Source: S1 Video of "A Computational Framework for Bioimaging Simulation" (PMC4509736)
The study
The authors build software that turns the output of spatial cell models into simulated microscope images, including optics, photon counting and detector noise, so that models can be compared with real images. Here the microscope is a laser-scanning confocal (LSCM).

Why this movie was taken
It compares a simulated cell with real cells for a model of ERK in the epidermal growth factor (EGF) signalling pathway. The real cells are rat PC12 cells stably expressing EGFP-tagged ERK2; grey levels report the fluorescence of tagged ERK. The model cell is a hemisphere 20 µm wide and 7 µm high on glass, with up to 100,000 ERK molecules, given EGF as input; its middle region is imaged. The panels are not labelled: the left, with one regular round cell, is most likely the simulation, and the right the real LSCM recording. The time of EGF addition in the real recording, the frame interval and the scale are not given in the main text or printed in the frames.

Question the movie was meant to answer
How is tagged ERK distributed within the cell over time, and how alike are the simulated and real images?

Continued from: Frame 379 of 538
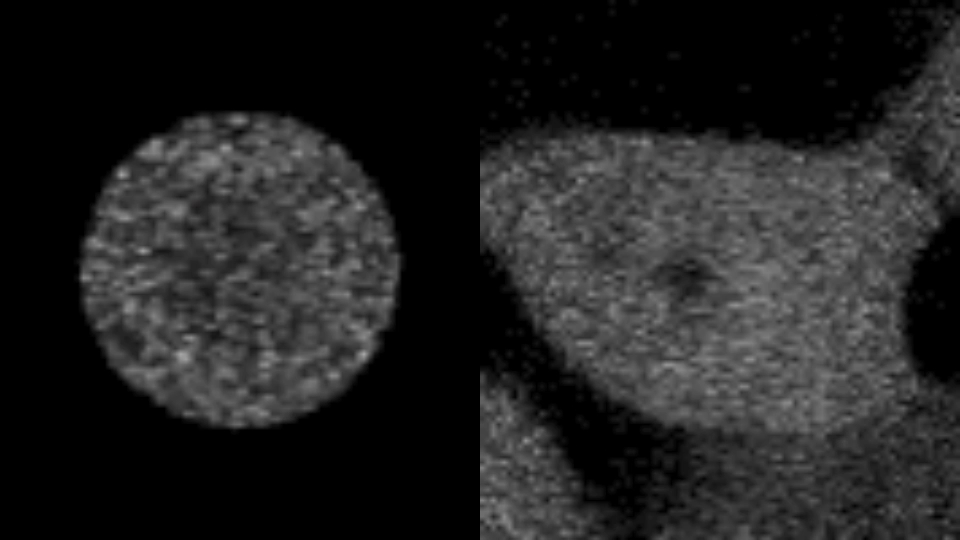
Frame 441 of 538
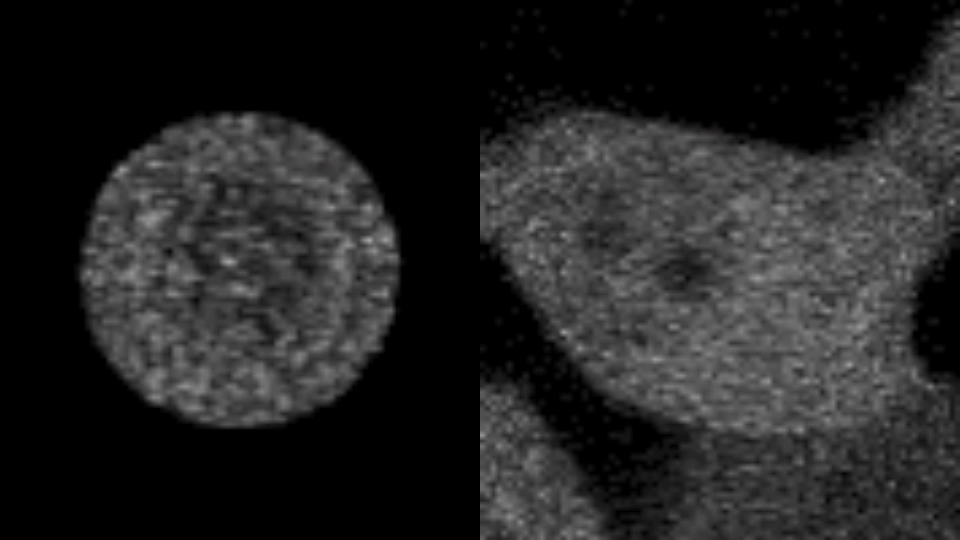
ERK in the presumed model cell is increasingly held in the cytoplasm again. The dim centre is faint in the first new images, then becomes a broad zone inside a brighter ring through the last three fresh patterns of grain, at about three-quarters of the rim level. From an even spread, that is roughly two-thirds of the way back to the starting contrast. As phosphorylation falls, the cytoplasmic binding sites in the model are presumably refilling, drawing ERK out past an even spread.

ERK2 in the real PC12 cell follows more weakly. The nucleoplasm around the nucleoli stays dimmer than the broad side of the cytoplasm in successive images, at nearly 0.9 and then a little below 0.85, so the step I called possible is now more likely. The second nucleolus has become visible again, yet the difference remains, which makes a shifted section less convincing. There is still no clear nuclear border, so recovery is partial; residual phosphorylated ERK2 or nuclear binding may be slowing it.

The real cell also raises its corner nearest the nucleus, while its opposite corner closes the gap to the neighbour, probably through continued actin-driven remodelling.

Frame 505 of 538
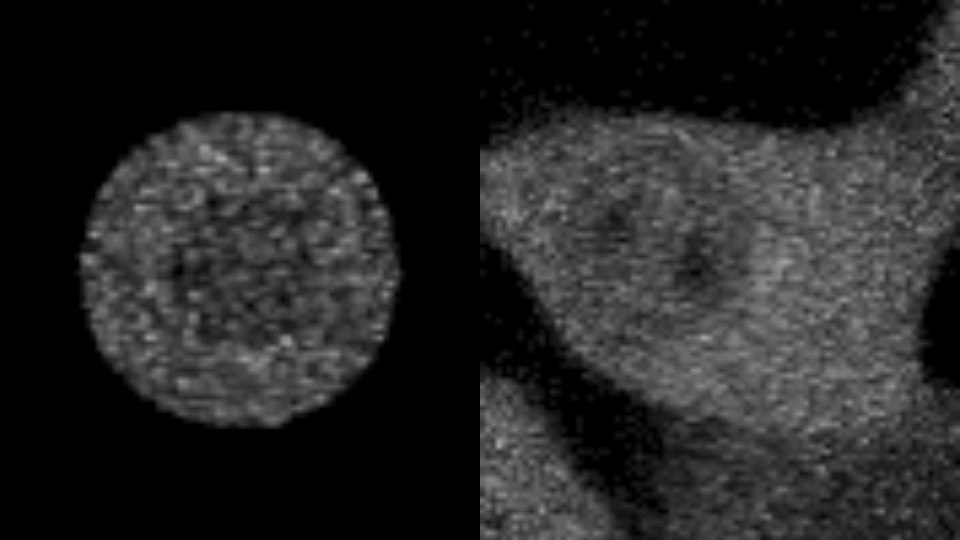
ERK2 in the real PC12 cell is now back under cytoplasmic hold, so the partial recovery of the last note has gone further. The nucleoplasm stays dimmer than the broad side through five new images, levelling off at about three-quarters of it, near but not quite at the starting contrast. In the newest the nucleus is again a dim round zone with a visible border, especially toward the broad side. Both nucleoli are dark and distinct there, so sharper focus may exaggerate that border, but focus alone would not explain the sustained dimming. Phosphatases have probably returned most ERK2 to its unphosphorylated form, letting MEK and other partners bind it in the cytoplasm. Bleaching alone would not produce this opposite contrast. The neighbour's nucleus is dim again too.

The presumed model cell keeps its dim centre through five fresh patterns of grain, with little further deepening, suggesting that it is near its resting balance. Both cells have thus shown nuclear entry, an excess of roughly one half at its highest, and return. The model entered later, and its excess declined earlier.

The real cell's upper edge also fills outward toward its neighbour, so reshaping continues after ERK2 has left the nucleus.

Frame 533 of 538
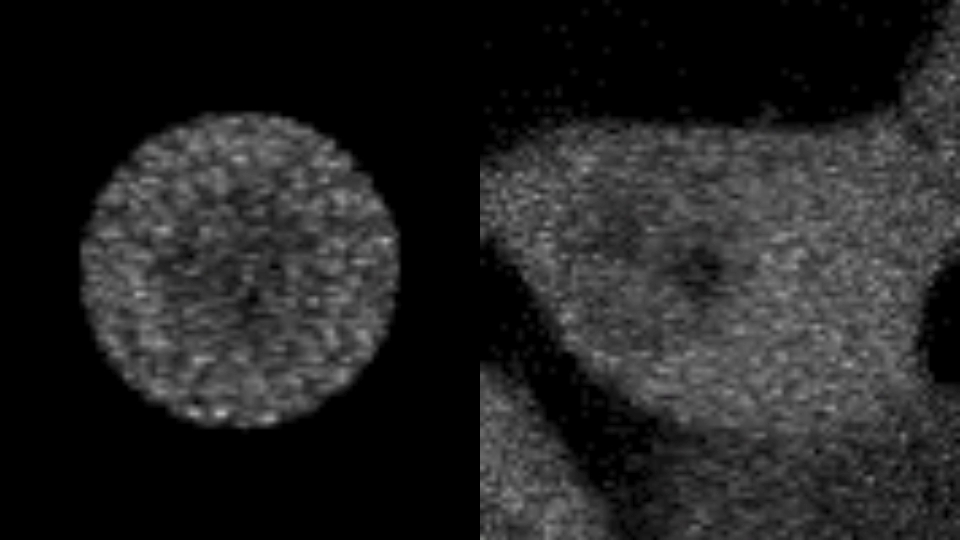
ERK has settled back into cytoplasmic hold in both cells, with no second wave of nuclear entry by this point. In the real PC12 cell, the nucleoplasm stays dimmer than the broad side of the cytoplasm through two new images. Its border is softer than in the last note and one nucleolus has faded, so sharper focus probably did exaggerate that border. The underlying balance looks unchanged: phosphatases have probably kept most ERK2 unphosphorylated and bound to MEK and other cytoplasmic partners, while import and export continue at matching rates.

The presumed model cell keeps its dim centre through two fresh patterns of grain, as expected near its resting state. The model therefore reproduces the order of entry, excess and return, but not the nucleoli or the changing cell shape.

The real cell's upper edge has straightened, and its corner now meets the neighbour across a thin dark seam, so its reshaping outlasts the ERK2 movement.

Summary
EGF signals through Ras, Raf and MEK to phosphorylate ERK2. In other work, phosphorylation frees ERK2 from MEK and other cytoplasmic partners so that it enters the nucleus, and dephosphorylation allows its return. Here tagged ERK2 made one such round trip; the tag reports location, not activity.

In the real PC12 cell, the nucleus began at about 0.7 times the cytoplasm (frame 1), drew level by frame 53, reached about 1.4 by frame 89 and held near 1.4–1.5 until about frame 215. It then fell to about 1.15 by frame 279 and was nearly level by frame 317. It was slightly dim again by frame 379 and settled near 0.75–0.8 from about frame 466. A neighbour's probable nucleus followed the same course. ERK in the presumed model cell started at about 0.65, evened out by frame 89, peaked near 1.45 around frame 153, dropped to about 1.1 by frame 229, was level by frame 279 and regained a dim centre by frame 379, ending near 0.7.

Falling phosphorylation probably let cytoplasmic anchors recapture ERK2. Neither cell showed a second wave. Elapsed times are unknown.

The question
The movie answers this largely. ERK2 is mainly cytoplasmic (frame 1), nuclear-enriched in both cells (frames 115–207), nearly even (frame 317) and cytoplasmic again (frame 533). The model matches the real cell in sequence and also in amplitude: start, peak and end contrasts all agree to within about 0.1. It differs in timing: its ERK levels out three or four images later (about 40 frames), and its excess begins to decline sooner. Its grain is stronger and coarser, which makes its nucleus look less distinct. It lacks nucleoli, an off-centre nucleus and shape changes.

With one main real cell, unlabelled panels, unknown EGF timing and uncertain alignment, these timing differences cannot be turned into rates or ascribed to a mechanism.

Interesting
1. Nuclear ERK2 leaves more slowly than it enters. The real nucleus climbs from about 0.76 to 1.44 times the cytoplasm in six images (frames 27–102) but needs about twenty to fall back through the same range (frames 215–466). The model shows a similar asymmetry, so its rules may suffice to produce it. Lingering MEK activity or nuclear binding could explain it. I am fairly confident if frames are evenly spaced. Add a MEK inhibitor at the peak, image an ERK activity reporter, and measure nuclear mobility by FRAP.

2. Nucleoli exclude ERK2 even when the surrounding nucleoplasm is bright (frames 89, 207). Dense packing or a lack of binding partners could cause this. I am confident of the exclusion, less so that these are nucleoli. Co-image fibrillarin and compare free EGFP.

3. The real cell reshapes while ERK2 cycles and continues after its return: its far side becomes concave and a corner meets a neighbour (frames 317, 533). This could be EGF-driven actin remodelling or ordinary motility; the link to EGF is a guess. Compare unstimulated and MEK-inhibited cells with an actin marker, using z-stacks to exclude focus changes.

